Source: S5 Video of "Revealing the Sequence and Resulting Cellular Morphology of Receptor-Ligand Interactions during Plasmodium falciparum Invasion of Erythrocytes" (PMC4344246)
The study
The authors film live blood-stage P. falciparum around schizont rupture, when merozoites are released among human erythrocytes. They interfere with different parasite-erythrocyte interactions and compare merozoite behaviour and erythrocyte shape. Deformation of a contacted erythrocyte is scored by eye from 0 (none) to 3 (extreme).

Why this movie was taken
It is the heparin condition. D10 strain parasites (D10 PfM3' in the methods) are filmed with 100 µg/ml heparin sulphate in the medium. Heparin binds several merozoite proteins, including a fragment of the surface protein MSP1. Single panel, transmitted-light (brightfield) time-lapse at 37°C, in greyscale with no fluorescent marker. The cells settle as a layer on the dish. Caption: 4 frames per second, shown at 2x real speed. The printed clock, partly cropped, appears to run from about 10 s to 3 min. No scale bar is visible in the first and last frames.

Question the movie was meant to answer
With heparin present, how do released merozoites behave towards nearby erythrocytes (contact, deformation, entry), and does the shape of the erythrocytes change?

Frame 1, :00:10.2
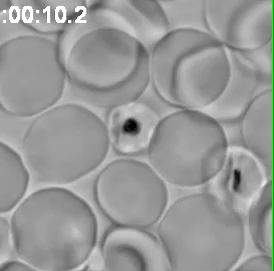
A mature *P. falciparum* schizont sits among uninfected erythrocytes, at or close to the point of releasing its merozoites. Over roughly two days inside its host cell, the parasite digests haemoglobin, crystallises the waste haem into haemozoin and divides into a dozen or more merozoites. Here the haemozoin forms one dense, light-absorbing clump, and the cell around it is pale and refractile, as expected once most haemoglobin has been consumed. The outline is still compact and rounded and no free merozoites are visible, so it appears not to have ruptured; single merozoites cannot be resolved inside. A second infected cell nearby, partly beside a healthy erythrocyte, carries a bar-shaped pigment mass; its stage is harder to judge.

In normal invasion, known from other work, a released merozoite attaches weakly, deforms the erythrocyte membrane, reorients its apex, forms a tight junction and enters within about a minute; the erythrocyte then often shrinks into a spiky echinocyte. Heparin binds merozoite proteins, including part of MSP1, so it probably blocks an early step. The neighbouring erythrocytes are the baseline: smooth-edged, with no spikes or local wrapping, and several close enough to the schizont to be reached immediately after egress.

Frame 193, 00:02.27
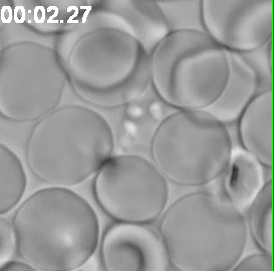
The schizont ruptures in this interval, so heparin has not prevented egress here. The clock counts down to rupture and then up again, placing the first frame about 10 s before egress and this one just over 2 s after. The parasite stayed compact for most of that time, then in the last few seconds became rounder with bright lobes around its pigment, probably packed merozoites. The burst itself is quick: the cell is still whole at clock zero, about ten separate merozoites lie loose in the gap by 0.8 s, and by 1 s some already lie over the erythrocytes on either side. In other work, the proteases SUB1 and SERA6 prepare the vacuole and host membranes for rupture, and the erythrocyte membrane's outward curling helps to fling merozoites out; neither is resolved here.

By 2 s three distinct merozoites and some fainter bodies occupy the gap, with the others probably out of focus. The haemozoin leaves its central position in the same burst; the blurred dark mass where two erythrocytes meet is probably that pigment in the residual body, rather than a merozoite-induced indentation. Nearby erythrocytes keep smooth outlines, but it is too early to judge heparin's effect on invasion. The second infected cell remains intact.

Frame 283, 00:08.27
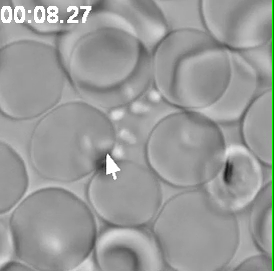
The merozoites have spread from the rupture site to the surrounding erythrocytes, so contact still occurs in heparin, but it has not yet led to membrane deformation. About four or five sharp bodies that first lay loosely in line across the gap now sit along the neighbours' margins. Blurred ones overlap the left and upper erythrocytes, and a faint one the right, probably lying above or below them. The authors mark a contact ("Con") at about 6 s at the left erythrocyte's edge beside the pigment, then score it "Def 0"; that edge stays smooth.

In other work, strong deformation needs EBA/Rh ligand binding and the merozoite's actomyosin motor. Heparin may be weakening the attachment before that stage, although brief non-deforming contacts also occur without inhibitor, so one contact proves little. The dark mass stays at the cell junction while merozoites move, supporting its reading as residual-body pigment. The second infected cell looks rounder but intact, probably having tilted.

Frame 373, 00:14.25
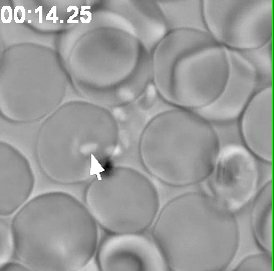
The marked merozoite keeps touching the left erythrocyte without indenting it, fitting a block before strong deformation. The authors again score "Def 0" at about 10 s. It then comes into focus as an elongated body and shifts roughly a quarter of a cell diameter from the margin toward the middle of that erythrocyte. It probably lies on the upper or lower surface rather than inside: no invagination forms, and entry within these few seconds would be unusually fast. The shift could be weak, reversible attachment or passive drift, since neighbouring cells also move slightly; a shallow dent seen face-on could be missed.

The other merozoites mostly linger near the erythrocyte margins, and visible outlines stay smooth. The residual-body pigment becomes more compact at the junction, partly through focus. The second infected cell's pigment bar spreads into a paler, striated patch, probably as the cell tilts or its pigment moves out of focus; it has released nothing visible.

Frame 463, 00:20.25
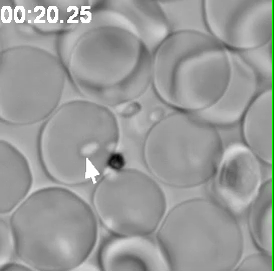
The marked merozoite now looks loosely held on the left erythrocyte rather than progressing through invasion. It stays at nearly the same place over that cell for about 6 s while other merozoites move, making the passive drift considered earlier less likely. Late in the interval its long axis tilts slightly. This could be rocking on a weak attachment, but apical reorientation cannot be judged because the apex is not resolved. The erythrocyte shows no indentation, wrapping or spikes, consistent with heparin blocking a step before strong deformation, probably by occupying merozoite surface proteins.

At the top of the gap, merozoites remain mobile: the bright bodies along the upper erythrocyte disappear from view by about 19 s, probably moving away or out of focus, while a dark-rimmed oval body comes into view near the left erythrocyte's shoulder, its identity uncertain. The haemozoin clump sharpens into a compact granular ball at the cell junction, supporting its residual-body identity. The second infected cell remains intact.

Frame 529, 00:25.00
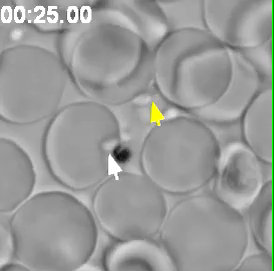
The marked merozoite slides back across the left erythrocyte to its margin, so it is held on the surface rather than committed to entry. It holds position until about 20 s, then travels roughly a quarter of a cell diameter by 25 s, meeting the residual-body pigment on the way. The erythrocyte itself moves much less, supporting the earlier reading that the merozoite lay on the surface, not inside. This could be weak gliding, a tug from the nearby residual body, or flow; the frames cannot separate these. The margin looks slightly notched where merozoite and pigment overlap it, but a dark fringe surrounded the out-of-focus merozoite even while it lay inside the outline, so this may not be a dent. The cell shows no wrapping or spikes.

At about 21 s the authors mark a second contact ("Con") for the dark-rimmed oval body, identifying it as a merozoite reaching the upper erythrocyte's edge. It tilts along that edge without indenting it, but by 25 s focus changes and neighbouring bodies make it hard to follow. Two contacts without strong deformation still fit heparin blocking an early step.

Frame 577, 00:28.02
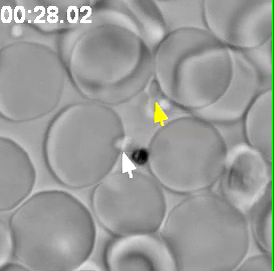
The marked merozoite stays at the left erythrocyte's margin while the residual body leaves it, so the two can now be told apart. The haemozoin ball moves about a fifth of a cell diameter across the gap to the right erythrocyte, mostly by 27 s. Because the merozoite does not go with it, the hold is more likely on the erythrocyte than a tether to the residual body. The margin looks notched around the merozoite at 25 s, and a smaller notch remains after the pigment has gone. This could be a shallow dent, but the out-of-focus merozoite carried a similar though weaker dark fringe while it lay inside the cell's outline, so overlap could produce much of it. In either case the membrane does not wrap the parasite and there is no progress to entry.

The second marked merozoite tilts along the upper erythrocyte and by 28 s probably slips into the cleft between the two upper cells. Neither cell wraps it. Contacts without strong deformation still fit heparin blocking an early step.

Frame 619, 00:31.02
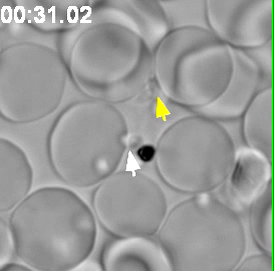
The marked merozoite stays at the left erythrocyte's margin without advancing, having been on or near this cell for about 25 s. It moves only as the cell itself shifts slightly, which fits a sustained surface attachment. The apparent notch beside it persists but does not deepen or wrap the parasite. A pale, rounded body becomes clearer between the merozoite and the pigment, perhaps a second merozoite or part of the residual body; its position outside the erythrocyte argues against entry. The haemozoin ball separates from the right erythrocyte by about 29 s, then nears it again, so that contact was probably passive.

At the upper cleft, a blurred bright body at the second arrow fades by 31 s while a dark-rimmed body lies separately in the cleft; my earlier account of the marked merozoite slipping in there may therefore have confused the two. Other blurred bodies appear over the left erythrocyte and at a lower cell's edge, probably free merozoites out of focus. No erythrocyte forms spikes, still consistent with heparin blocking an early step. The second infected cell tilts, remaining intact.

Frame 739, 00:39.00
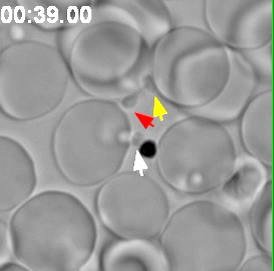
Free merozoites are still exploring erythrocytes more than half a minute after egress, but none visibly progresses to invasion. One blurred body crosses from a lower erythrocyte's edge onto the right erythrocyte and then stays in one area, while another over the same cell travels roughly half of its diameter downward, stopping beside the first. Their different paths argue against uniform flow; weak gliding, diffusion or local currents remain possible. The membrane shows no indentation beneath either.

The authors' first arrow now follows the oval body between the left erythrocyte and the pigment, so the pale body noted earlier is probably the marked merozoite, and the bright spot on the margin may be another. That spot still overlaps the margin, but the outline around it is otherwise smooth and no pocket forms.

A third marked merozoite passes along the upper erythrocyte from about 34 s, is scored "Def 0" by the authors at about 35 s, and reaches the left erythrocyte's shoulder by 39 s, lying elongated there without wrapping. Repeated contact without deformation or spiking fits heparin blocking an early step. The second infected cell tilts further but remains intact.

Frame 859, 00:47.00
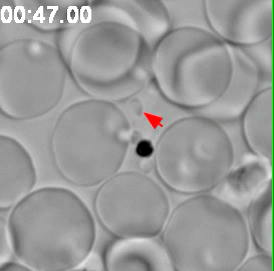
The first two marked merozoites stay where they are without deforming anything: the authors label the first "Remains attached" at about 41 s and the second at about 44 s, and then stop following them. The oval body beside the pigment does persist at the left erythrocyte's margin, and a dark-rimmed body persists at the upper cleft. In this film, then, heparin still permits contacts of more than 20 s but not the deformation or entry expected to follow.

The third marked merozoite is less settled. It lies on the left erythrocyte's shoulder until about 44 s, briefly joined there by a bright body, probably another merozoite. By 47 s it has pivoted into the gap beside the upper erythrocyte, leaving a smooth shoulder. A nudge, diffusion or weak gliding could explain this.

Over the right erythrocyte, a bright body moves steadily from near the lower edge to past the centre, roughly 40% of the cell's diameter, then fades into a faint ring. This is probably a merozoite leaving focus on the surface, not an intracellular ring stage: no indentation or tight junction is seen.

The erythrocytes remain unspiked. The second infected cell shifts and tilts but has not ruptured.

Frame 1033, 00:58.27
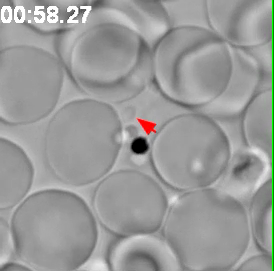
The merozoites are still outside the erythrocytes almost a minute after egress, by which time successful invasions in other work are often complete. The left erythrocyte shifts away by roughly a tenth of its diameter, and the bright body that overlapped its edge now straddles or lies just outside it, against the oval merozoite beside the pigment. That places it on the surface rather than inside, and the margin it leaves has no pocket. The third marked merozoite returns from beside the upper erythrocyte to the left erythrocyte's shoulder at about 51–53 s, and the authors label it "attach" at about 54 s. It then stays close alongside that margin while turning and changing focus, without indenting it. Its contact is therefore regained, not simply lost.

Over the right erythrocyte, the faint ring fades by about 53 s, supporting its reading as a surface merozoite. Another bright body stays over this cell's lower part. A broad shadow develops along the far side, probably tilt or a gentle bend rather than invasion-driven deformation.

A bright body, probably a merozoite, appears between two lower erythrocytes at about 53 s and remains there without indenting either. None becomes spiky, again fitting an early blockade by heparin. The second infected cell remains unruptured.

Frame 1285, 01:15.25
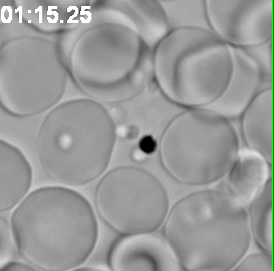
The merozoites still move over erythrocyte surfaces without entering, more than a minute after egress. The one between the two lower erythrocytes slips along the cleft and probably onto the larger cell, where a bright body sits by 1:04. Pale and dark patches then develop over that cell and persist while its margin stays smooth. They could be several out-of-focus merozoites or shallow membrane undulations; clear spikes are absent. The body over the right erythrocyte's lower part fades by 1:04, leaving no indentation, so it probably left focus or detached.

From about 1:06 another body appears, faintly at first, over the left erythrocyte and moves about a fifth of the cell's diameter toward its middle. That cell has receded from the gap, but the bright body and oval merozoite stay paired outside it, so neither has invaded. The third marked merozoite stays near the shoulder, still without wrapping. Repeated, unproductive contact fits heparin blocking an early step, though surface motion could be gliding or drift. The second infected cell tilts, blurring its pigment, without visible release.

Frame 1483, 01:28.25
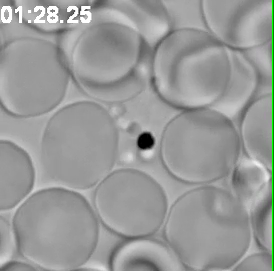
The merozoites keep making surface contacts almost 90 s after egress, with no visible entry. At the upper cleft, where the second marked merozoite was last seen, a hooked dark ring about one merozoite wide appears inside the upper right erythrocyte's margin at 1:16 and shrinks to a dark knot on that margin by about 1:28. The cell's edge shifts over the cleft as it appears, so this is probably a held merozoite overlapped by the erythrocyte, though a shallow local dent is possible. The cell neither wraps it further nor changes shape.

The merozoite over the left erythrocyte rests until about 1:17, then crosses toward the gap while fading and is gone by 1:26. That cell shows no pocket or lasting pit, so this was probably a surface merozoite leaving focus or detaching. A bright body near the pigment at 1:28 could be the same one, but the track is broken.

On the large lower erythrocyte, the patches shift and largely clear by 1:24, favouring mobile, out-of-focus merozoites over spikes. A curved shadow remains near the second infected cell, with a bright body inside it by 1:26. It could be a shallow dimple, but the shadow precedes that body and may reflect tilt or overlap. With margins still unspiked, an early heparin blockade remains plausible. The second infected cell remains unruptured.

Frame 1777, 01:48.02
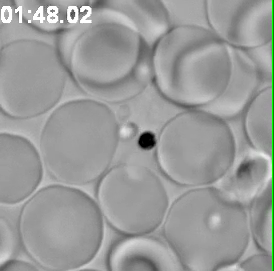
A free merozoite probably wanders over the large lower erythrocyte without entering, still weakly held at 108 s. The bright body leaves the curved shadow, crosses about a quarter of the cell's diameter by 1:35, reaches the centre sharper by 1:38, then stays nearly still for 10 s. If it is one merozoite, its stop-and-go path fits intermittent attachment or weak gliding, though currents remain possible. Its pale halo is probably defocus, since no pocket or margin deformation accompanies it. The shadow remains beside the second infected cell after the body leaves, so the dimple I suggested earlier is unlikely; overlap or tilt fits better.

Of the two bodies below the pigment, one appears at the cleft between the left and lower middle erythrocytes by 1:41, and a faint one overlies the latter by 1:48. The bright-and-oval pair now touches the left cell's margin, which stays smooth. No erythrocyte spikes, fitting heparin's early block. The second infected cell tilts, unruptured.

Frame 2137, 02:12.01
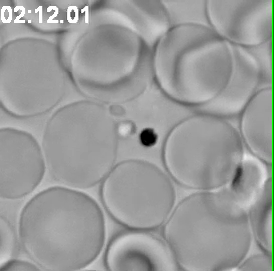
The merozoites keep moving over erythrocytes and losing contacts, and none visibly enters more than two minutes after egress. On the large lower erythrocyte, the body that had stayed nearly still moves about a third of the cell's diameter toward the far side between 1:52 and 1:56. One like it, probably the same, is back nearer the gap by 1:58 and fading by 2:00. The surface is clear by 2:08, with brightness in the cleft above that could be this merozoite. Reversing direction argues against steady flow; diffusion or intermittent gliding on weak contacts remains possible. Another crosses roughly 40% of the left erythrocyte toward its shoulder between 1:54 and 2:00, then fades, and a body crossing onto the lower middle erythrocyte by 1:56 vanishes within 4 s. Neither leaves a pit.

The upper-cleft bright body fades after 2:00, while the dark knot stays on the upper right erythrocyte's margin. The third marked merozoite, probably, rotates and settles sharply on the left erythrocyte's shoulder beside the persistent bright-and-oval pair. None of these contacts produces wrapping, and no cell spikes, which fits heparin blocking an early step. The second infected cell tilts, showing its pigment as a narrow bar, without rupturing.

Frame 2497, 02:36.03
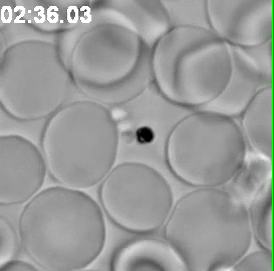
The merozoites are still outside the erythrocytes more than two and a half minutes after egress. The one on the left erythrocyte's shoulder fades by 2:16 and a bright body occupies its place by 2:24. If it is the same parasite, bright and grey forms reflect depth or orientation rather than different stages. By 2:28 it, the neighbouring bright body and the grey oval one form a loose chain reaching the residual-body pigment, perhaps through weak adhesion to one another and to the remnant. The left erythrocyte's margin stays smooth and convex.

Over the right erythrocyte, two bright spots are visible by 2:24, one lies at the gap-side margin at 2:28, and none remains by 2:36. They leave no pit, so these were probably brief surface contacts. The absence of wrapping or spikes fits heparin blocking an early step.

Between 2:34 and 2:36 the second infected cell's pigment bar fades to a patch and its outline softens. Its bright cap stays in place and nothing is released, so it is probably tilting or leaving focus again, not rupturing.

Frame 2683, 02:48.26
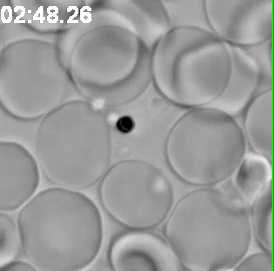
The merozoites remain outside nearly 2 min 50 s after egress, and some long contacts now loosen without any entry. The dark body that had sat on the upper right erythrocyte's margin, probably the second marked merozoite, leaves it by about 2:39 and drifts down into the gap. The margin behind it is smooth, so roughly two minutes of contact left no lasting dent.

By about 2:42 the residual-body pigment closes on the nearer bright merozoite, and the two stay together along the left erythrocyte's shoulder, suggesting a weak parasite–remnant hold. The farther one shifts away toward the cleft with the upper erythrocyte. The grey oval body, probably a merozoite, leaves the chain below the pigment, appearing first as a pale disc, then a thin body, then a faint bright ring. This fits tumbling or movement in depth after losing contact.

A bright body reappears over the lower middle erythrocyte at 2:42, dims, then returns by 2:48 without a pit. Margins remain unspiked and unwrapped, consistent with heparin blocking early invasion. The second infected cell shows a rounded, refractile outline around its pigment again, consistent with tilting.

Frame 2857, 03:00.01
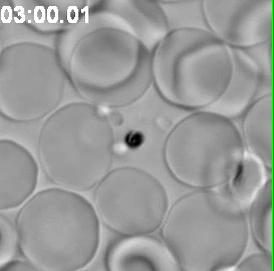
The merozoites end the recording still outside the erythrocytes, three minutes after egress. The hold I suggested between one merozoite and the residual body breaks by about 2:52: the pigment then drifts away by about a fifth of a cell diameter, while that merozoite stays near the left erythrocyte's shoulder beside the brighter one. It changes from bright body to ring to grey disc within seconds, as does the one that left the upper cleft, now drifting toward the right erythrocyte. This supports tumbling or movement in depth rather than separate parasite forms. The merozoite below the pigment touches the remnant by 3:00, and the one over the lower middle erythrocyte reaches its edge at 2:50, then vanishes without leaving a pit.

No erythrocyte visibly wraps a merozoite or becomes spiky. Contacts that persist or recur without deformation fit heparin blocking a step between first attachment and strong deformation. This movie cannot identify the protein: MSP1 is one candidate, but in optical-tweezer work deleting it did not weaken merozoite attachment, and heparin may inhibit more broadly (PMC11449297). The second infected cell ends with its pigment as a narrow bar inside a rounded outline, unruptured.

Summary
A *P. falciparum* merozoite normally attaches to an erythrocyte, deforms its membrane, reorients, forms a tight junction and enters, usually within about a minute (known from other work). This movie shows the system stalling early in that sequence. The schizont is intact at clock zero, and about a second later its merozoites have dispersed, leaving haemozoin in a probable residual body. By 6–8 s merozoites touch neighbouring erythrocytes. One moves over the left erythrocyte at 14–20 s and returns to its margin by 25 s. The authors score its early contacts 0, score a third merozoite 0 at about 35 s, and label the first two "Remains attached" at about 41 and 44 s and the third "attach" at 54 s. From 39 s to 2:12, other merozoites cross, rest on or leave several erythrocytes without leaving pits. A body held at the upper cleft, probably the second marked merozoite, leaves only at about 2:39. By 3:00 several remain outside. The second infected cell tilts repeatedly but does not rupture.

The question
With heparin, merozoites still reach and touch erythrocytes. Some contacts last seconds, while others last tens of seconds or more, so attachment is not abolished. I saw no strong deformation, wrapping or entry, and no spiky erythrocytes. Frames at 8–20 s, 39–58 s and 3:00 show this best. In the authors' untreated film of the same line, cells are strongly bent by 26 s, invasions are marked at 26–40 s and cells become spiky from about 1:10; none of this happens here. The only possible shape changes are local: an apparent notch at 25–28 s and a hooked ring at an upper erythrocyte's margin at 1:16–1:28. Both may be overlap with an out-of-focus merozoite.

The movie answers the behavioural question clearly for this rupture, but it is one rupture: merozoites that left focus cannot be followed, and a shallow dent seen face-on could be missed.

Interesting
First, attachment outlasts deformation: merozoites stay beside a cell yet do not bend it. Heparin may block a step after first contact, or make attachment too weak to pull on the membrane. MSP1 is the usual suspect, but deleting it did not weaken attachment in optical-tweezer work, whereas removing EBA and Rh ligands did (PMC11449297). Measuring detachment force with heparin on MSP1-deficient merozoites would test this. Confidence is moderate.

Second, the cells never become spiky. In the authors' cytochalasin D film (another parasite strain), erythrocytes become spiky with merozoites still on their surfaces. Heparin therefore probably acts upstream of whatever triggers spiking, and cytochalasin D downstream. Confidence is moderate; recording erythrocyte calcium in both conditions would test it.

Third, merozoites travel over erythrocytes in stop-and-go paths, notably at 1:28–2:00, with an apparent reversal. This could be weak gliding that survives heparin, or diffusion and currents. Confidence is low because tracks break. Compare tracks with cytochalasin D added to heparin, using inert beads as flow controls.

